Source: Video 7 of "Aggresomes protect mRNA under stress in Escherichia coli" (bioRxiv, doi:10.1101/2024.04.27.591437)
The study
The authors stress E. coli in ways that deplete ATP (arsenite, the HokB toxin, starvation) and ask how mRNA behaves in relation to aggresomes, membraneless protein-rich bodies described in their earlier work. They combine live imaging, RNA sequencing and polymer physics modelling.

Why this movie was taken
It is one of a set following single transcripts in live cells exposed to sodium arsenite (2 mM in the figure legend; the methods give 20 mM for time-lapse medium). By the listing order the transcript here should be glpK, but no label in the frames confirms this. The mRNA carries an 8-Pepper aptamer tag lit by HBC530 dye (cyan); HslU-mCherry, the aggresome marker protein, is magenta; overlap looks white. Structured illumination microscopy, one merged panel, one cell, with the cell body outlined by a yellow dashed line. There are 7 frames; no clock or scale bar is visible in the two frames checked, and the interval is uncertain.

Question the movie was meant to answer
How are the tagged mRNA and HslU distributed in the cell during arsenite exposure, and does either distribution change over time?

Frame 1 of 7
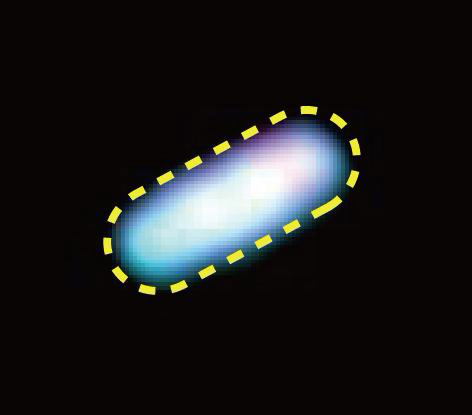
This single E. coli cell has no internal membranes, so its mRNAs and proteins share one crowded cytoplasm around the nucleoid. HslU, the ATPase that unfolds substrates for the HslV protease, is normally soluble there; in earlier work it joined aggresomes, protein-rich condensates that form as ATP falls. Arsenite attacks closely spaced thiols, including the lipoamide of pyruvate dehydrogenase, and so probably starves the cell of ATP while damaging proteins. The tagged transcript, probably glpK (glycerol kinase), is seen because HBC530 fluoresces strongly when bound by the Pepper aptamers. The experiment asks whether HslU condenses and whether this mRNA enters the condensates, stays outside them or disappears.

At this point the cell appears to be in a dispersed, pre-aggresome state: both mRNA and HslU-mCherry fill most of the cytoplasm, with no discrete focus of either. The mix is uneven, with mRNA signal dominating at one pole and HslU relatively stronger along one flank of the opposite half. That could be an early local enrichment, or simply uneven expression or nucleoid exclusion. The strong overlap along the midline does not show binding, because two soluble molecules overlap wherever the rod is thickest, and near-saturated signal could hide small clusters.

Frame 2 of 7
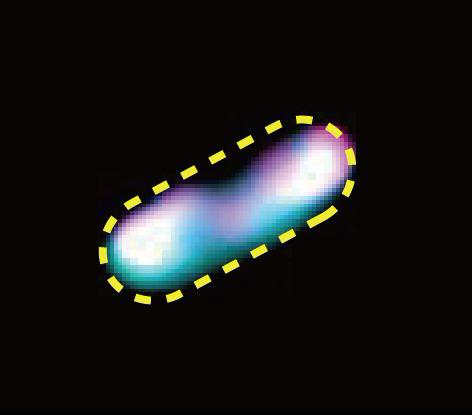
The cytoplasm is sorting itself: HslU and the tagged mRNA, nearly continuous along the rod before, now concentrate in two broad zones, one near each pole, leaving midcell depleted and one flank there almost empty. HslU has probably begun to condense as arsenite lowers ATP and damages proteins, since in other E. coli work aggregates collect at poles, where the nucleoid leaves room. These zones are still too broad and saturated to be called mature aggresomes, and a weak HslU-rich patch persists at midcell.

The mRNA is also enriched in both polar zones, but much of it still runs along one flank through midcell, so it has not simply followed HslU. Exclusion by the nucleoid could push both molecules poleward without any binding. HslU lies toward the opposite flank at both ends, so the apparent side-by-side separation could partly be channel misalignment.

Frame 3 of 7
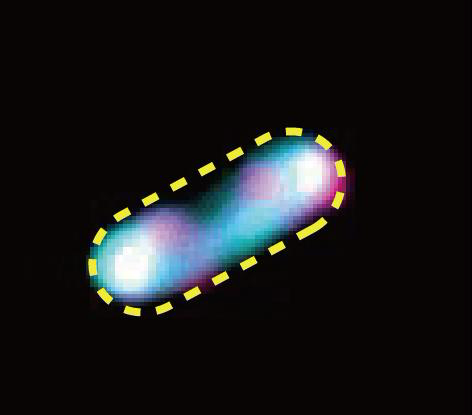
HslU appears to be leaving midcell ahead of the transcript: its midcell signal has roughly halved since the last frame, while the mRNA there has hardly changed. The brightest HslU has also shrunk into a rounded core near each pole, with a weaker HslU-rich patch inward of each; the broad HslU-rich end regions around them have contracted little. This would fit protein beginning to collect into condensates as ATP falls, since in other work HslU is an early entrant to aggresomes, which often lie at the poles (PMC13386906), though photobleaching could also shrink the saturated cores. The inward patches may be small condensates that have moved or newly formed, but one frame cannot separate these from passing fluctuations.

The tagged mRNA peaks in the same polar cores, so some transcript may be entering the condensates, although saturation and blur cannot distinguish entry from close packing at the poles. A substantial mRNA pool still spans midcell, so recruitment is at most partial.

HslU has switched flank relative to the mRNA only at the two polar caps; further in, it stays on its earlier flank. A uniform channel misalignment cannot produce both, so either local sorting or molecular movement between exposures contributes.

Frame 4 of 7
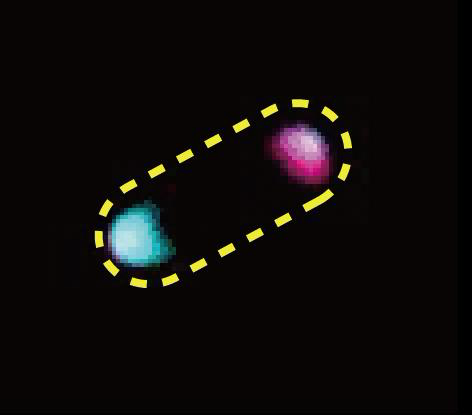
The cell now shows its detectable mRNA and HslU in just two polar bodies. Polar aggresome-like condensates holding HslU and some transcript are the likely reading, but how complete the collection is cannot be judged: midcell, where mRNA was plentiful one frame ago, is now as black as the medium outside the cell. Losing both pools to that level in a single step, while the polar cores also dim, points to a raised display threshold at least in part, so a dilute pool may remain. Transcript outside the bodies may have been drawn poleward, degraded or simply hidden. The weaker inward HslU patches are gone too, whether merged into the poles, dissolved or too dim to see.

The two bodies differ in composition: one is mRNA-rich, with a pale core implying some HslU and an inward fringe of mRNA alone, while the other is HslU-rich, with mRNA in only part of it. Channel shift could explain the fringes but not this opposite balance between poles. The transcript therefore overlaps HslU without scaling with it, perhaps because the condensates recruit RNA unequally, though overlap still does not prove entry.

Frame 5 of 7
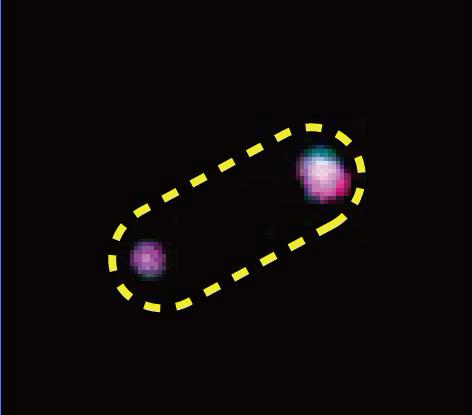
The two polar bodies are now more alike, each holding HslU and mRNA together, but their ranking by transcript has reversed. The formerly mRNA-rich body has lost roughly 85% of its displayed mRNA signal, including the inward fringe, leaving a small, round, dim focus in which HslU dominates. At the opposite pole the mRNA signal has risen by about 40% until much of the HslU body overlaps it, with HslU alone along one flank and a thin mRNA rim along the other.

Because one body gained signal as the other lost it, neither uniform bleaching nor a single change of display range can explain the reversal. It is not a balanced exchange either: the gain at one pole is only about a sixth of the loss at the other. Transcript may have left or been degraded at one pole while more accumulated at the other, but no mRNA is seen crossing midcell, and a tilt in focus could also shift brightness between poles. The unequal recruitment I suggested earlier therefore looks unstable rather than a fixed property of each condensate. HslU persists at both poles, consistent with a protein body that outlasts changes in its associated RNA.

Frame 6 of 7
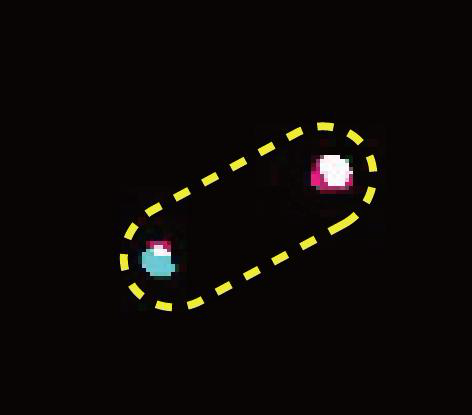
The two polar bodies have diverged again. One is now shown almost entirely as transcript, with HslU reduced to a small cap on one flank and only a sliver of overlap. At the other pole, mRNA and HslU share most of a smaller body, with a crescent of HslU alone on its inward side and one flank. HslU sits off-centre in opposite directions at the two poles, so a uniform channel shift cannot explain both, although movement between exposures might.

The mRNA is again conspicuous at the pole where it had faded, but this need not be new arrival. Both bodies now switch abruptly from empty to a flat maximum, so the display contrast has probably been stretched, and the faint transcript already there could look bright; focus or altered dye signal could add to this. Permanent loss of all transcript at that pole is still ruled out. The smaller HslU area there is harder to explain by stretching alone and weakens my earlier idea of a protein body outlasting its RNA: HslU may have left, or transcript may be clustering beside the condensate. Midcell stays empty of detectable signal, making polar confinement the steadier feature and composition the variable one.

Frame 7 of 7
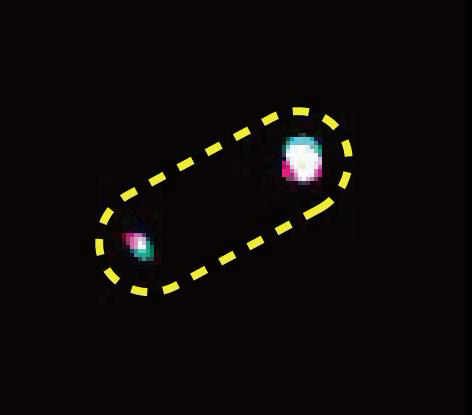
The cell ends with transcript and HslU still confined to the same two polar bodies, while their composition changes again. At the pole that was almost all transcript, the mRNA has fallen to about half, leaving a small body with HslU on one side, mRNA on the other and overlap between. The opposite body has grown by about a fifth, almost entirely through more mRNA, while its HslU area is nearly unchanged; it is mostly overlap, with an mRNA-only cap on one flank and HslU alone at its other edges. Transcript and HslU therefore vary separately within shared bodies, as far as the still near-saturated display allows.

The first pole's transcript signal has now dropped, returned and dropped again, so this looks more like fluctuation, whether from exchange, focus, dye signal or display contrast, than steady recruitment or decay. The two markers are again offset in opposite directions across the cell. That could be partial demixing, but slight cell rotation between exposures would do the same.

Overall, HslU and mRNA went from dispersed to polar, with HslU thinning at midcell before the mRNA did. This supports co-localisation in aggresome-like bodies, without proving that the mRNA is inside them or protected.

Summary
In *E. coli*, mRNA and soluble proteins share one cytoplasm. Arsenite attacks thiols and probably lowers ATP, and earlier work shows that ATP-depleted cells gather proteins, with HslU among the early entrants, into aggresomes that often sit at the poles (PMC13386906). No clock is visible, so times are frame numbers.

In frame 1, HslU and the tagged transcript (probably glpK) filled most of the cell without discrete foci. By frame 2 both were enriched toward the poles. In frame 3 midcell HslU halved again while the mRNA there hardly changed; HslU formed bright polar cores with weaker patches inward of them, and the mRNA peaked in the same cores but still spanned midcell. By frame 4 detectable signal remained only in two polar bodies, one mRNA-rich and the other HslU-rich. Through frames 5–7 both markers stayed polar while their balance changed: at one pole the displayed mRNA fell, returned and fell again. Probably HslU condensed where the nucleoid leaves room and transcript collected with it, but nucleoid exclusion of both molecules could contribute. The clearing in frame 4 is exaggerated or even partly created by the display, because midcell becomes as black as the medium in one step.

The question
Both distributions change: HslU and the tagged mRNA go from dispersed (frame 1) through polar enrichment with a remaining midcell mRNA pool (frames 2–3) to two polar bodies (frames 4–7). The movie answers the question partly. The redistribution and shared polar location are clear, but overlap is incomplete and variable: one body is mostly mRNA in frames 4 and 6, while the opposite body is mostly overlap in frames 6 and 7. Saturation, blur and possible movement between exposures prevent proof that mRNA enters the condensates. The amount of mRNA lost or protected cannot be judged, and one cell without an untreated control cannot show that arsenite is the cause. In the same study's Videos 9 and 10, listed as transcripts that do not form foci under arsenite, tagged mRNA stays spread along the cell in the frames viewed, so polar collection is not automatic for every tagged mRNA.

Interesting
First, HslU leaves midcell before the mRNA in frame 3, which would suggest that protein condenses first and recruits RNA later. The sister movies argue against a general rule: in Videos 5, 6 and 8, tagged mRNA is strongly polar while HslU still fills or spans midcell. Transcript may therefore gather before the visible HslU focus in some cells. Confidence in either order is low, because the transcripts differ, each movie shows one cell, and the markers may differ in brightness and display range. Fast two-channel imaging of many cells, with fixed contrast and swapped fluorophores, would test the order.

Second, displayed transcript at one pole falls, recovers and falls again (frames 4–7). Condensates may exchange RNA with a dilute pool too dim to see. Confidence is low, since the recovery coincides with a harsher display contrast, and focus or dye binding could also contribute. The fall from frame 4 to 5 is firmer, because the other pole gained signal meanwhile, though far less than was lost. Z-stacks, FRAP of each marker and smFISH at fixed times would help.

Third, HslU's weaker inward patches in frame 3 are gone by frame 4, when only polar bodies remain. Small condensates may merge or dissolve in favour of larger ones. Confidence is low, because neither process was seen and the patches may have fallen below detection. Faster tracking, with and without nucleoid compaction, would separate coalescence from dissolution and test nucleoid exclusion.

